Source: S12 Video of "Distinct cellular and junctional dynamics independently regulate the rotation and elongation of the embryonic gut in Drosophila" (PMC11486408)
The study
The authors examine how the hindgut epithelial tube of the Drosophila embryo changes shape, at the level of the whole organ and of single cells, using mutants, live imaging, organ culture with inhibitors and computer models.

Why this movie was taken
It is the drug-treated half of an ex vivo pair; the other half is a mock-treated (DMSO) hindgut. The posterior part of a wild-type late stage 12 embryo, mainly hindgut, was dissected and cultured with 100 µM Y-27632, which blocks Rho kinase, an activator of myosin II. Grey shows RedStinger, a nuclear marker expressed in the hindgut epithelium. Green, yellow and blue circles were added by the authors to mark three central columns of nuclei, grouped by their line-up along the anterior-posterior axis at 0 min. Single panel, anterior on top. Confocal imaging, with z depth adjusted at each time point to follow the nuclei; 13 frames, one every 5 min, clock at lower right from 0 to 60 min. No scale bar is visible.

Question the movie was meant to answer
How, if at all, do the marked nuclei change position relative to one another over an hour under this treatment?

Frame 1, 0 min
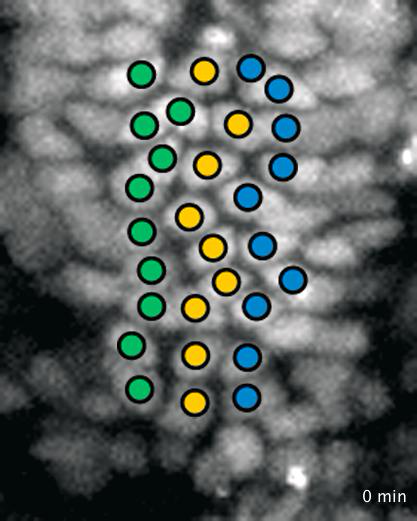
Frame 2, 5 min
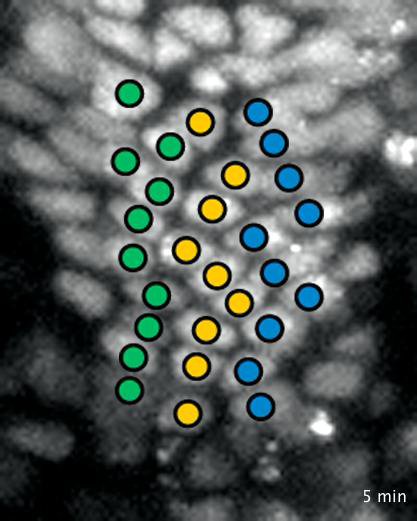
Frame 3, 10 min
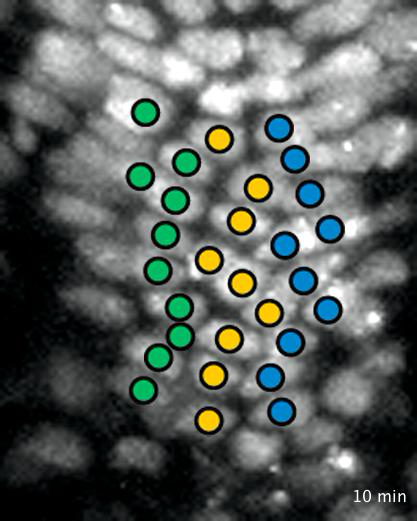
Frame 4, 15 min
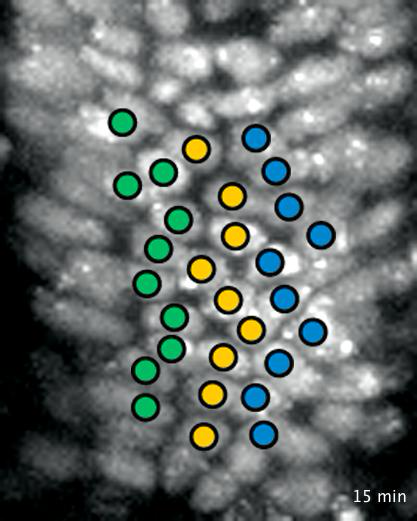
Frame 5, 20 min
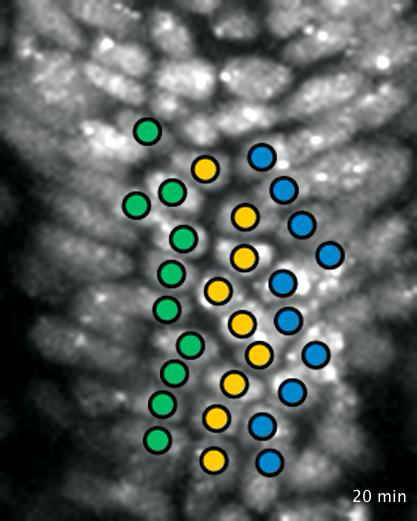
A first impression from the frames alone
One row boundary slips by about a cell spacing in the normal left-handed direction in all three columns. Seen: from 0 to 15 min the cell anterior to this boundary moves leftward relative to its posterior neighbour by about one cell spacing in each of the three columns, by similar amounts. In the central column the offset changes sign, keeps growing and does not recover by 60 min. In the outer columns it partly reverses, mostly in the left one. The notes averaged all neighbour pairs and found almost no sliding, and the average hides this boundary because the next boundary posteriorly partly compensates in the central and right columns. Inference: residual contractility may drive early sliding at a single boundary, or Rho kinase may be needed to spread slip between rows instead of starting it. Passive buckling of a transverse row is an alternative.

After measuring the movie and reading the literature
One cell row shifts as drugged gut settles
In one cut-out fly embryo gut treated with a Rho-kinase blocker, three neighbouring columns of marked nuclei all shift left by nearly one cell spacing at the same row boundary in the first 15 minutes, but the whole tissue is moving and shortening then and similar row shifts occur in three of four other movies, so the cause is untested and passive settling is the likelier one.

What could not be tested comes first: there is no z stack, no readable membrane at this boundary and no second drug-treated gut. The cause is therefore untested, and all claims concern one specimen.

The hindgut normally twists left because each cell slides left past the one behind it. The paper says a Rho kinase inhibitor abolishes this. The first reader saw one row boundary slip left anyway.

The slip is there. In 3 of 3 columns the offset changes by -33 to -35 px in 15 min, against a spacing of 37.6 px. One step of 35 px removes 74% of the affine residual variance. Shifting identities by one row fits far worse. Unmarked nuclei support it on the left flank in the first interval; the right flank and the third interval do not. The permutation p of 0.013 is post hoc.

It is not special to the drug. Using one criterion, a shift of at least 0.45 spacing in all three columns, 3 of 4 other movies show row-wide leftward shifts: wild type, E-cad and Par-3, but not DMSO. Average sliding is meanwhile detected where expected: mean 60 min step -16.6 px in DMSO and -12.5 in wild type, against -1.0 here and -2.9 in E-cad. The paper's average conclusion stands for this movie.

I favour passive settling at about 60%. The tissue moves 75, 59 and 40 px in the three slip intervals and then slows; columns shorten from about 325 to 280 px; flanking rows become V-shaped. Slip correlates with tissue motion (rho 0.59, p 0.04). Several measurements go against me. The second interval has motion but little slip. Unsigned slip does not correlate (p 0.19), nor does non-affine motion after the first three intervals (p 0.33). Other movies show no link between crop translation and non-affine motion. All 8 row-wide shifts, overlaps counted, are leftward, which favours a residual chiral contribution; I give that 17%, since only 3 of the 8 are in tissue without average sliding. The idea that Rho kinase spreads slip has no support in the one DMSO movie.

Fig 5C shows the positions without comment, Fig 5F pools them, and Table 2 gives 0.4% intercalation under the drug. Inaki 2018, the nearest other paper opened, defines cell sliding and warns of poor z resolution and whole-organ motion. What remains new is the row and timing in one gut. Tracking in 3D across the paper's drug-treated guts would decide.

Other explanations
1. Residual chiral sliding at one boundary: about 17%. For: leftward, 3 of 3 columns, early, drug added after dissection; 8 of 8 row-wide shifts across movies are leftward. Against: 5 of those 8 are in wild type or Par-3, which slide anyway, so only 3 (1 drug, 2 E-cad) bear on non-sliding tissue; E-cad mutants, where average sliding is nearly absent, show them too; net slant here is near zero. Needed test, not possible here: membranes, replicates.
2. Rho kinase needed to spread slip between rows: about 2%. Against: the single DMSO movie has no row-wide seed (0 of 60 triples) while its mean step reaches -16.6 px by 60 min.
3. Refocus or parallax with hand-placed markers at different depths: about 13% alone, likely contributing. For: z adjusted every frame. Against: the step lasts through later refocusing; radial parallax should be opposite on left and right (inference). Untestable without z.
4. Ordinary variability picked after the fact: about 6%. For: row-wide shifts in 3 of 4 other movies. Against: this one has the best step fit.
5. Wrong nuclei tracked: about 2%.

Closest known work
Nearest: PMC11486408 (opened: Methods and passages), same specimen and pairwise measure. Same: leftward relative nuclear displacement. It reports only the pooled average at 30 min steps. PMC5997448 (opened: passages; Inaki 2018) defines chiral cell sliding from 2D nuclear tracking and warns of poor z resolution and whole-organ motion; no one-boundary slip in the passages read. Left as new: the row location and 0-15 min timing in one drug-treated gut. Not opened, listed by search only: PMC5891590, PMC5104503, PMC9010114. Searches for localized row slip found nothing relevant.

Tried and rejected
Off-by-one tracking: rejected. Smooth affine or quadratic bend as a full account: worse than one step. Membranes in S10: too blurred. Flank patches: partial support in one interval on one side only. Brightness, saturation and gradient show no single jump at the slip, but do not measure depth. My first claim that such a shift recurs only in the E-cad movie was wrong: a common criterion finds it in 3 of 4.

